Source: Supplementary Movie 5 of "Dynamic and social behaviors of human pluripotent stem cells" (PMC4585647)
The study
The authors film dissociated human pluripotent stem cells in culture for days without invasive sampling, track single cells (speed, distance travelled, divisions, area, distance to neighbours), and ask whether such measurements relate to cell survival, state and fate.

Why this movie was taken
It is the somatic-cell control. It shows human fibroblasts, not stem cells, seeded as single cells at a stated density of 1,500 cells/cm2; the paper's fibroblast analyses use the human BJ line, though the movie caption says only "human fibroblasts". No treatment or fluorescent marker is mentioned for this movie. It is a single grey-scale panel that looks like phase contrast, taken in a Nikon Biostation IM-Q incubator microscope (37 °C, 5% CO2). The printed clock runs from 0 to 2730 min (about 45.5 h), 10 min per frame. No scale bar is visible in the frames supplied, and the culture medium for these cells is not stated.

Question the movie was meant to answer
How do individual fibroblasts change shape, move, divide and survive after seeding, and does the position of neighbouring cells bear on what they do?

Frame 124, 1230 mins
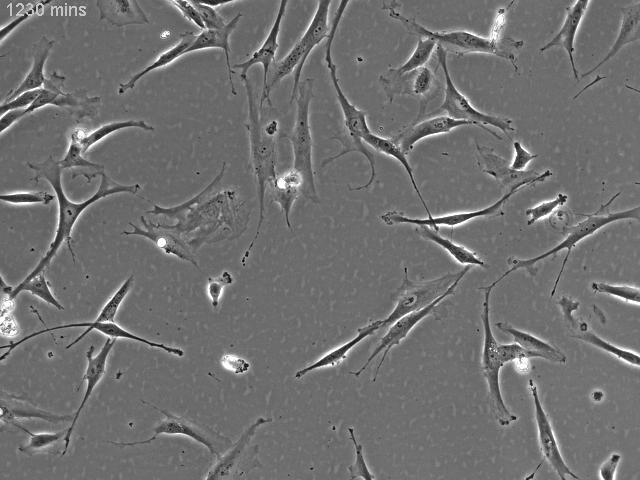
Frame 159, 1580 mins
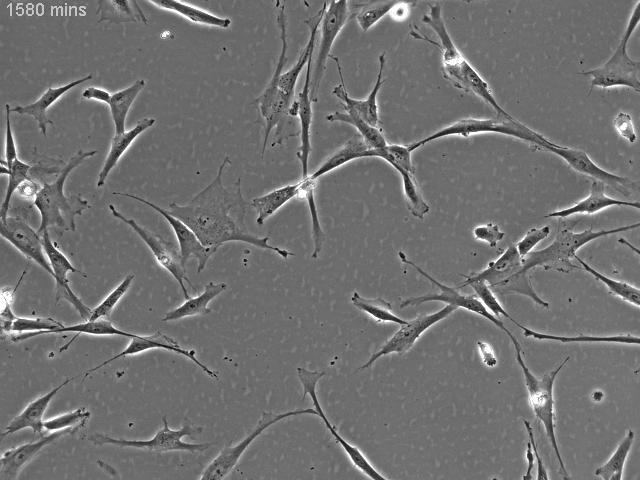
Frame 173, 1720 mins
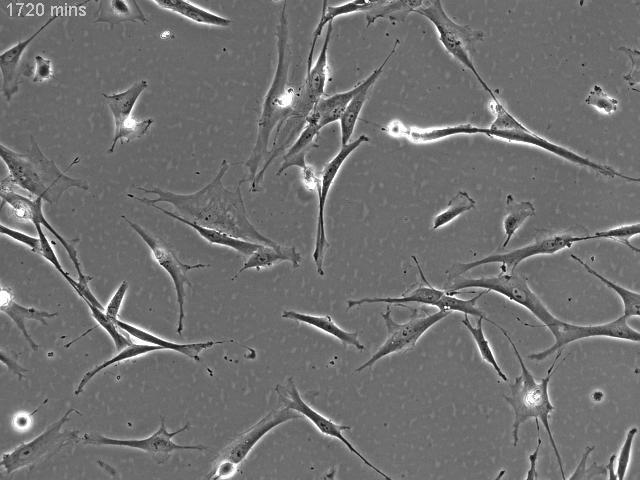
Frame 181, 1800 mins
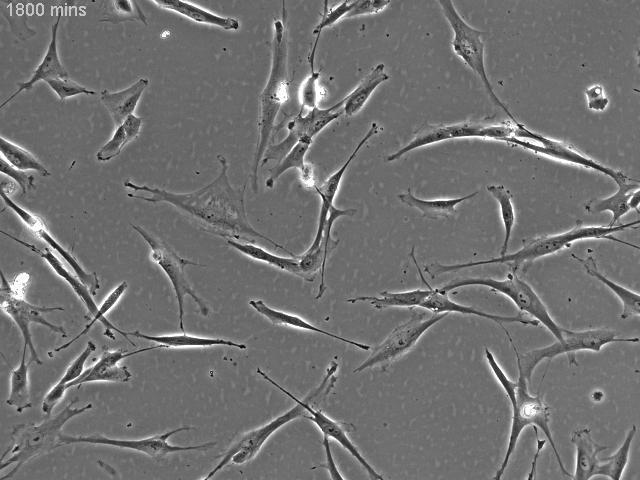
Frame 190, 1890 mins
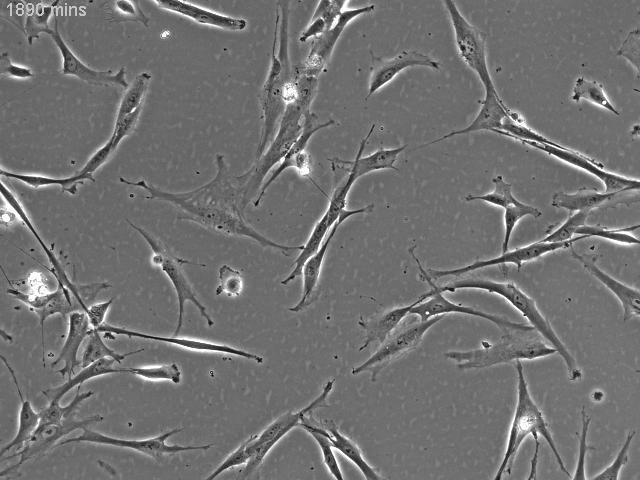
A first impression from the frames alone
A shrunken cell rides a living fibroblast for about 14 h and changes optically, as if being engulfed. A small cell rounds and shrinks by 1150 min on a spindle cell. It is brilliantly refractile until about 1320 min, then by 1400 min is a dimmer ring over the carrier's body, stays there through about 1720 min, and is a small bump on the carrier's flank by 1870-1950 min. The carrier remains spread and motile. Fibroblasts are known to act as non-professional phagocytes, so slow uptake is possible. A corpse stuck on top and losing its contents would look similar.

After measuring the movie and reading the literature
Dead cell is passed between three living fibroblasts
In one filmed case among human fibroblasts, a cell shrinks to a bright ball on a neighbour, abruptly loses its brightness about four hours later, and is then carried off by a second cell and left on a third, where it breaks into dark granules.

One corpse was followed. Its location relative to the carriers' membranes could not be tested, because phase contrast has no depth and there is no label. The first reader's object is real, but the movie after their window argues against engulfment by the first carrier.

A small spread cell between spindle fibroblast A and a broad flat cell darkens, retracts and rounds between 1030 and 1120 min. It becomes a saturated ball 8-9 px across and stays so until 1360 min, carried by A. The fading is not gradual: from 1360 to 1370 min the saturated area falls from 55 to 21 px, while the rest of the field neither dims nor blurs. The ball becomes a dark compartment with a bright crescent, then a granular ring. That suits a corpse losing its contents; it would also suit a phagosome, and this was not separated. Contrast measured later in a check does not fall steadily, but the tracker had slipped.

By 1810-1950 min the body stands at A's edge as a sphere with its own halo. Motile fibroblast B then crawls over A. From about 1980 min the ring lies beside B's nucleolus and moves off with B while A's granules and side spike stay put. Between roughly 2030 and 2150 min ring and nucleus overlap, so identity there is by eye. At 2160-2200 min the ring bulges out, clear of B's nucleolus, and is left as a compact dark body on broad cell C. It stays compact until about 2400 min, then breaks into granules near C's nucleus; uptake by C is possible but untested.

So the body changes carrier twice. I favour a surface-stuck corpse passed along by motile cells (0.65 outside A throughout); uptake by A followed by expulsion remains at 0.22.

How general this is cannot be said. Of four riding bodies viewed in this movie, one is this relay, one probably changes carrier, one is undecidable, and one was alive and respread. In four other movies, coarsely surveyed, one possible change of carrier was seen (Movie 7) and the full sequence in none.

The paper uses these fibroblasts as a motility and neighbour control and does not mention this in the passages and figures checked. Fibroblast uptake of dead cells is known, and corpses changing holder are on film in astrocyte cultures. What remains new is one relay among three fibroblasts. Labelled membranes, a pH-sensitive corpse dye and z-stacks would decide it.

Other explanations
R1. Slow engulfment by A through to digestion (finder). For: the sphere lies over A's body and loses its halo; fibroblasts can take up corpses. Against: step of 10 min or less, no cup seen, body leaves with B. About 0.03.
R2. Uptake by A, then expulsion and transfer. For: dark compartment with crescent and granular ring on A; later emergence at A's edge. Against: no membrane is shown and a ruptured surface corpse would look the same. About 0.22.
R3. The ball is alive. For: a larger bright ball in this movie rides a fibroblast and respreads at frames 43-54, so brightness alone does not mean death. Against: this one never respreads or divides, and fragments. About 0.03.
R4. Mistaken identity: the ring over B is B's nucleus, or a different body comes off B. For: ring and nucleus overlap in about 204-216. Against: ring and nucleolus are separate at 199-203 and 218-219. About 0.06.
R5. Focus, exposure or drift. Against: a check. Under 0.01.
R6. Final uptake by C (compatible with the main explanation): compact body becomes granules near C's nucleus; passive break-up on top of C fits too. About 0.5.

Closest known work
Nearest: PMC3312890 (opened, passages): astrocytes in culture collect and engulf whole dead cells; in one video a neuron adheres to a corpse and pulls it, and corpses are then collected by an astrocyte, so a corpse changing holder is already on film. Differs: cell types, injury model, ends in engulfment.
PMC6796833 (opened, passages): NIH3T3 fibroblasts engulf dying peers in 4-h co-culture. Same: fibroblasts and dead peers. Differs: uptake scored, no hand-over seen in the passages read.
PMC7461560 (opened, passages): human dermal fibroblasts attach to and internalise melanosome clusters and apoptotic melanocytes. Differs: internalisation, no exchange.
Not opened (abstract only): PMC5712531, non-professional efferocytosis including fibroblasts; PMC4669715, tethering of corpses.
Left as new: one corpse relayed among three fibroblasts of one untreated culture. Six searches found no such report; open-access titles and abstracts only.

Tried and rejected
Brightest-pixel tracking past frame 142 slipped to carrier halos and was replaced by eye readings on gridded pictures. The drift test is unusable at several frames after 170, where cells cross the window. The bright cluster was not counted: ownership undecidable. The ball of a check was tested as a second corpse and rejected because it respreads. Focus or exposure change was rejected.

